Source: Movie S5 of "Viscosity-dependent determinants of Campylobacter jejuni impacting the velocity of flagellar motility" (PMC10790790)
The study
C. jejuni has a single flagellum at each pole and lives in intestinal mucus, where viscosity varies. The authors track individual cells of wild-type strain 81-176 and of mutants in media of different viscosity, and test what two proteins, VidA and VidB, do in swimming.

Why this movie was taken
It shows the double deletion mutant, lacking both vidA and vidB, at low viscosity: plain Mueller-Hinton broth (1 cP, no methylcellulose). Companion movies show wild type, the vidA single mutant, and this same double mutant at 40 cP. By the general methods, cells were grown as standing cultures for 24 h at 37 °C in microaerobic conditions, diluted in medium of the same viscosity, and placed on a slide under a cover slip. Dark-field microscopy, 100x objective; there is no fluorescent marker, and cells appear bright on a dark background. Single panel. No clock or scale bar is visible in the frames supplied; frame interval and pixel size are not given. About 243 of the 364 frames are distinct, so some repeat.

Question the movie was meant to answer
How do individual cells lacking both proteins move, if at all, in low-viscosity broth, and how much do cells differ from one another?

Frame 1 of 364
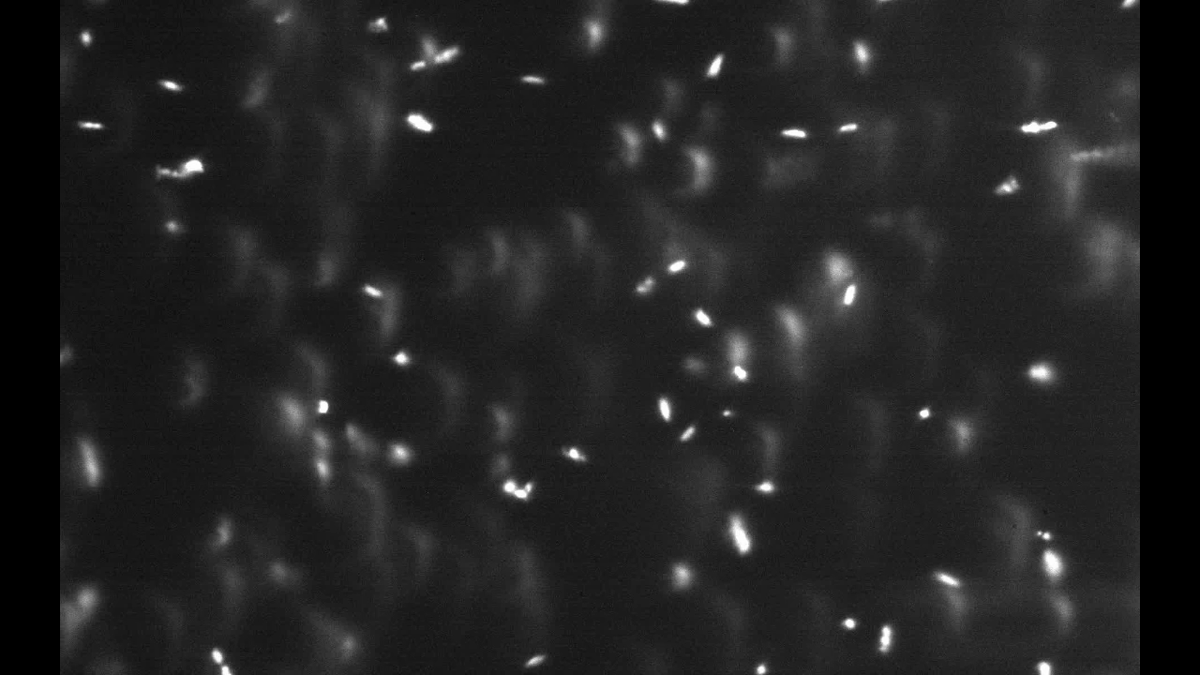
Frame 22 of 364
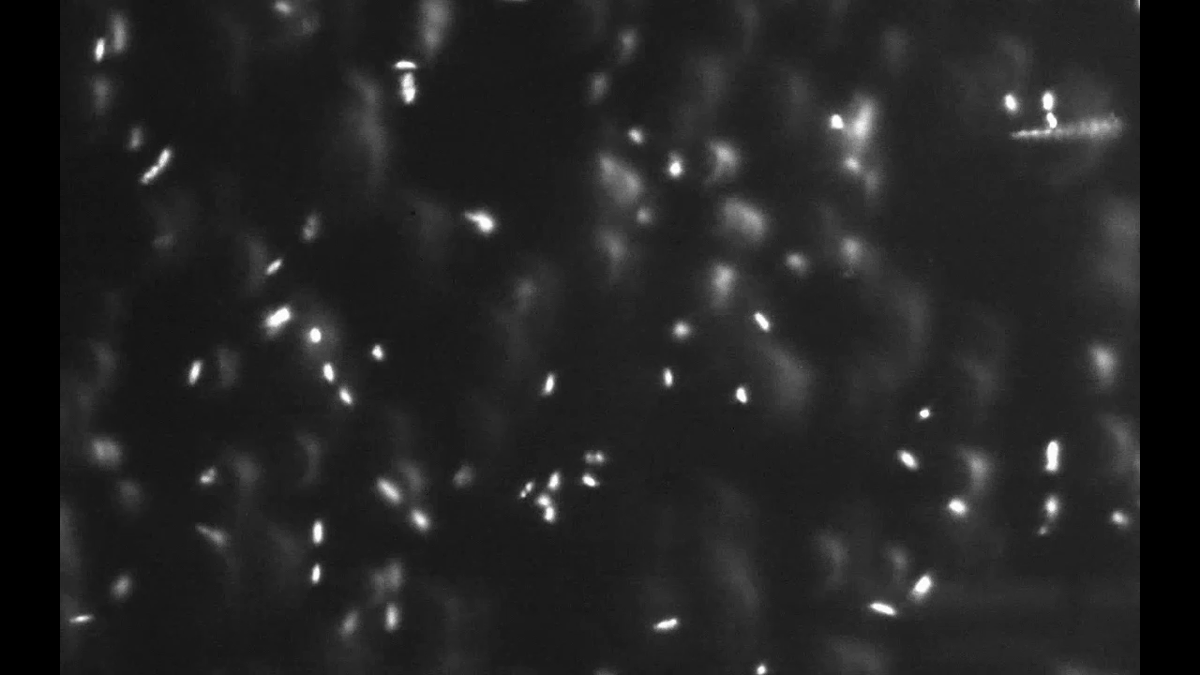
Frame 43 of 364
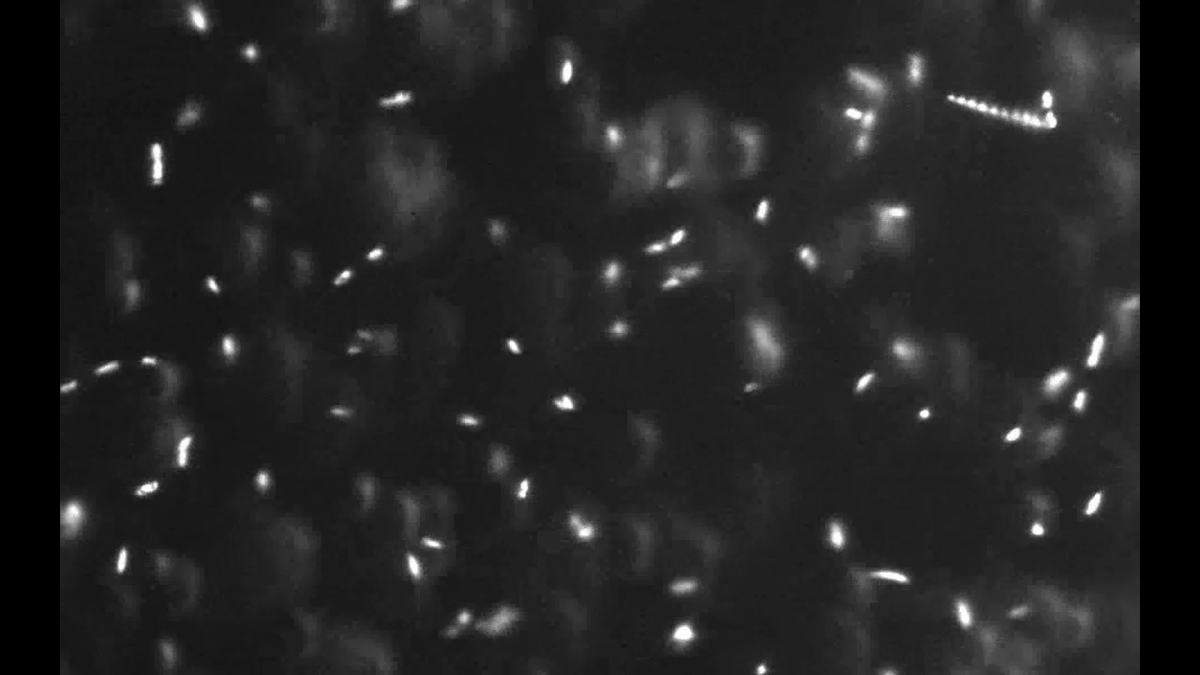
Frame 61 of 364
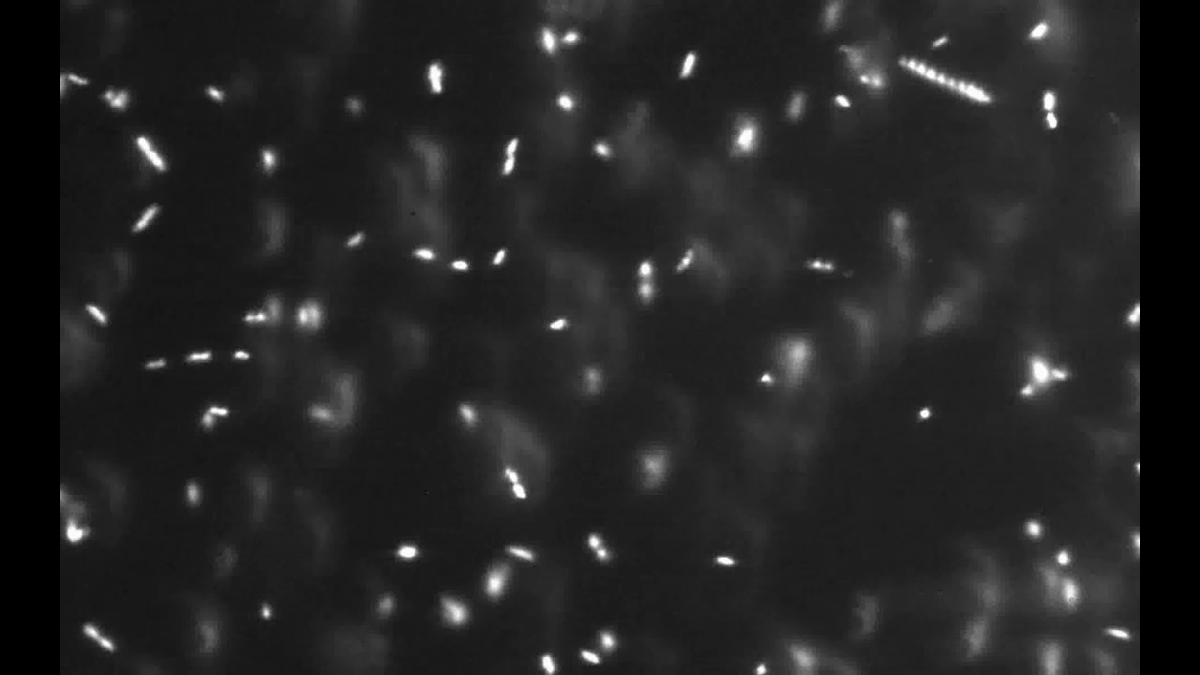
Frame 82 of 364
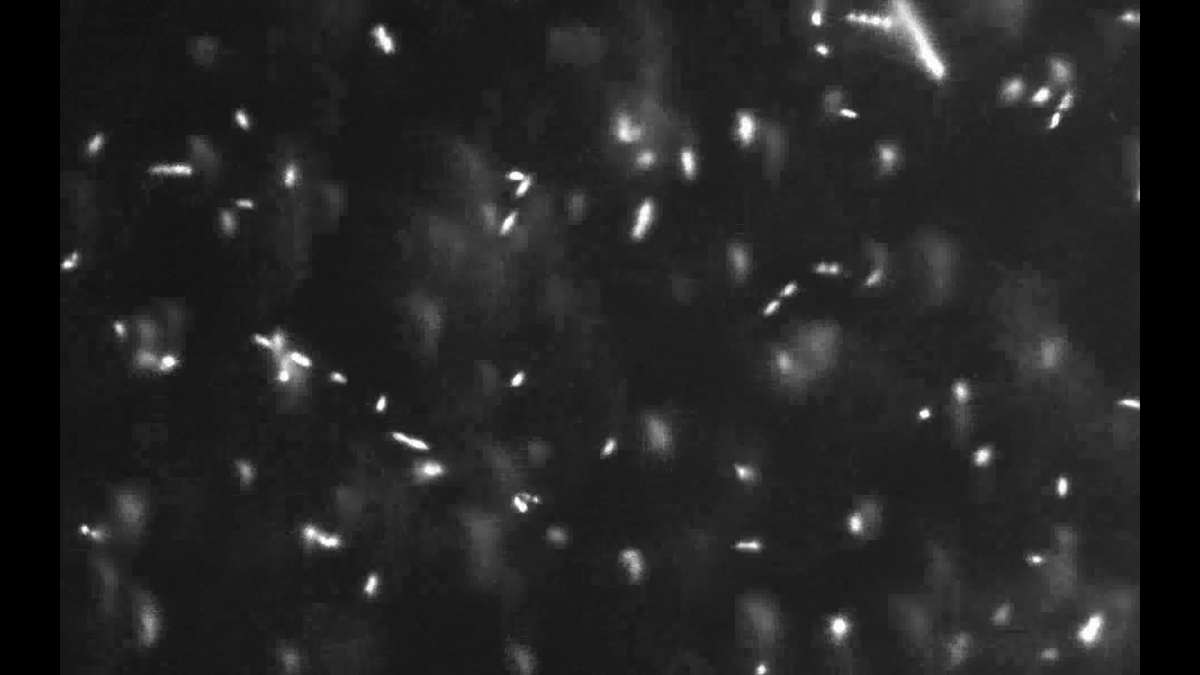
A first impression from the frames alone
Losing VidB as well as VidA goes with swimming where the vidA single mutant is nearly immobile. Seen: many double mutants swim throughout. The earlier tracking comparison gave about 15% of tracked time nearly stationary here, about 97% in the vidA single mutant and about 30% in wild type at the same viscosity. Inference: VidB may hold back motility at low viscosity when VidA is absent, so VidA could normally relieve that inhibition. The double mutant also spends less time stationary than wild type, so VidB may restrain some wild-type cells too. The background does not state this genetic relationship. One film per strain, with possible differences in sticking to glass, keeps it tentative.

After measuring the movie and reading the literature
Removing VidB lets stalled vidA mutants swim again
In thin broth, 26 of 27 Campylobacter cells lacking VidA stayed put in one film, against 2 of 63 cells lacking both VidA and VidB; the source paper already reports and tests this difference.

The first reader saw that cells lacking both VidA and VidB swim in thin broth while cells lacking only VidA hardly move, and inferred that VidB holds swimming back unless VidA relieves it. Both parts hold, and both are the central result of the source paper, so nothing here is new.

What is seen. In one film per strain, I asked how many cells present in the first frame keep their place for at least 90% of the film: 26 of 27 in the vidA mutant, 2 of 63 in the double mutant, 2 of 61 in wild type, and 12 of 19 in wild type overproducing VidB. At high viscosity the standstill is absent: 0 of 68 vidA and 0 of 75 double-mutant cells are fixed. Tracking agrees: 95% of vidA time is below one pixel per frame, against 18% in the double mutant and 27% in wild type, close to the reader's figures. Repeated frames do not affect the fixed-cell counts.

What is weaker. The claim that the double mutant is less stationary than wild type rests on modest differences in single films (18 against 27% of time; 3.9 against 8.5% long-lag persistence), and the fixed-cell counts do not differ. The paper's replicated speeds support it: 27.8 against 11.6 um/s.

A caution. Most still vidA objects (20 of 26) hold position within one pixel and about one degree. Free paralysed cells should jiggle, so I infer that many are attached to glass, and the films may overstate loss of drive. Attachment alone is unlikely: suppressors selected in broth carried vidB changes in 126 of 127 cases, and the paper plots slow-swimming vidA cells. No adhesion control was found in the passages read, and none can be run on these films.

Source paper. It cites this movie for the comparison, plots it in Fig 6, shows vidB deletion nearly doubling and VidB overexpression sharply lowering wild-type speed (Fig 7), VidA complementation (Fig 2), immediate response to viscosity (Fig 3) and protein blots (Fig 5). The Fig S1 image could not be opened; its legend was read. Restoring vidB to the double mutant was not found. A later paper (PMC12445086) repeats the model and the gain in speed from deleting vidB.

Untested: whether VidB touches the motor. Brake or clutch is the authors' proposal and remains inference.

Verdict: confirmed, correctly interpreted, already published in the source paper.

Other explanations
1. Sticking to glass. For: 20 of 26 still vidA objects have position SD below 1 px, median angle SD 1.0 degree in 22, which suggests attachment because free paralysed cells should jiggle (established physics); slides were only ethanol-cleaned. Against as sole cause: suppressors selected in broth culture hit vidB; the paper also plots slow vidA movers at 1-13 um/s (Figs 1, 4, 6), though its vidA violin median at 1 cP is near zero (Fig 1C), which does not separate the two; speed switches at once on changing viscosity (Fig 3), but methylcellulose could also change sticking. A non-stick slide test cannot be run here. Contributes to the film contrast 0.7; sole cause 0.05.
2. One film per strain, differing density (67 against 28 blobs per frame). Against: paper pooled triplicates, more than 100 cells per strain. 0.03.
3. Duplicate frames or playback rate. Against: occupancy and long-lag counts are insensitive to it. 0.01.
4. Faulty flagella in vidA. Against: normal EM and agar motility (Fig 2) and 0 of 68 cells fixed at 40 cP. 0.02.

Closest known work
PMC10790790 (source, opened): the same finding, movie and explanation; nothing is left as new.
PMC12445086 (opened): later paper, restates that VidB represses motor output at low viscosity and VidA counteracts it; deleting vidB raised speed at 1 cP in WT and long-filament mutants, but not in the short-filament mutant.
PMC12222027 (opened): C. jejuni motor structure; no match for VidA or VidB.
PMC10140304 and PMC12713396 (search abstracts only): YcgR, a c-di-GMP-dependent flagellar brake in E. coli and Salmonella; similar effect, but the source paper found no c-di-GMP role for VidB.

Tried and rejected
First detection script gave no output and was rerun at half resolution. Playback artefact rejected with occupancy and long-lag counts. WT and double-mutant jitter is not used as an attachment control because passing swimmers contaminate the windows. Absolute speeds not computed: no scale or clock.

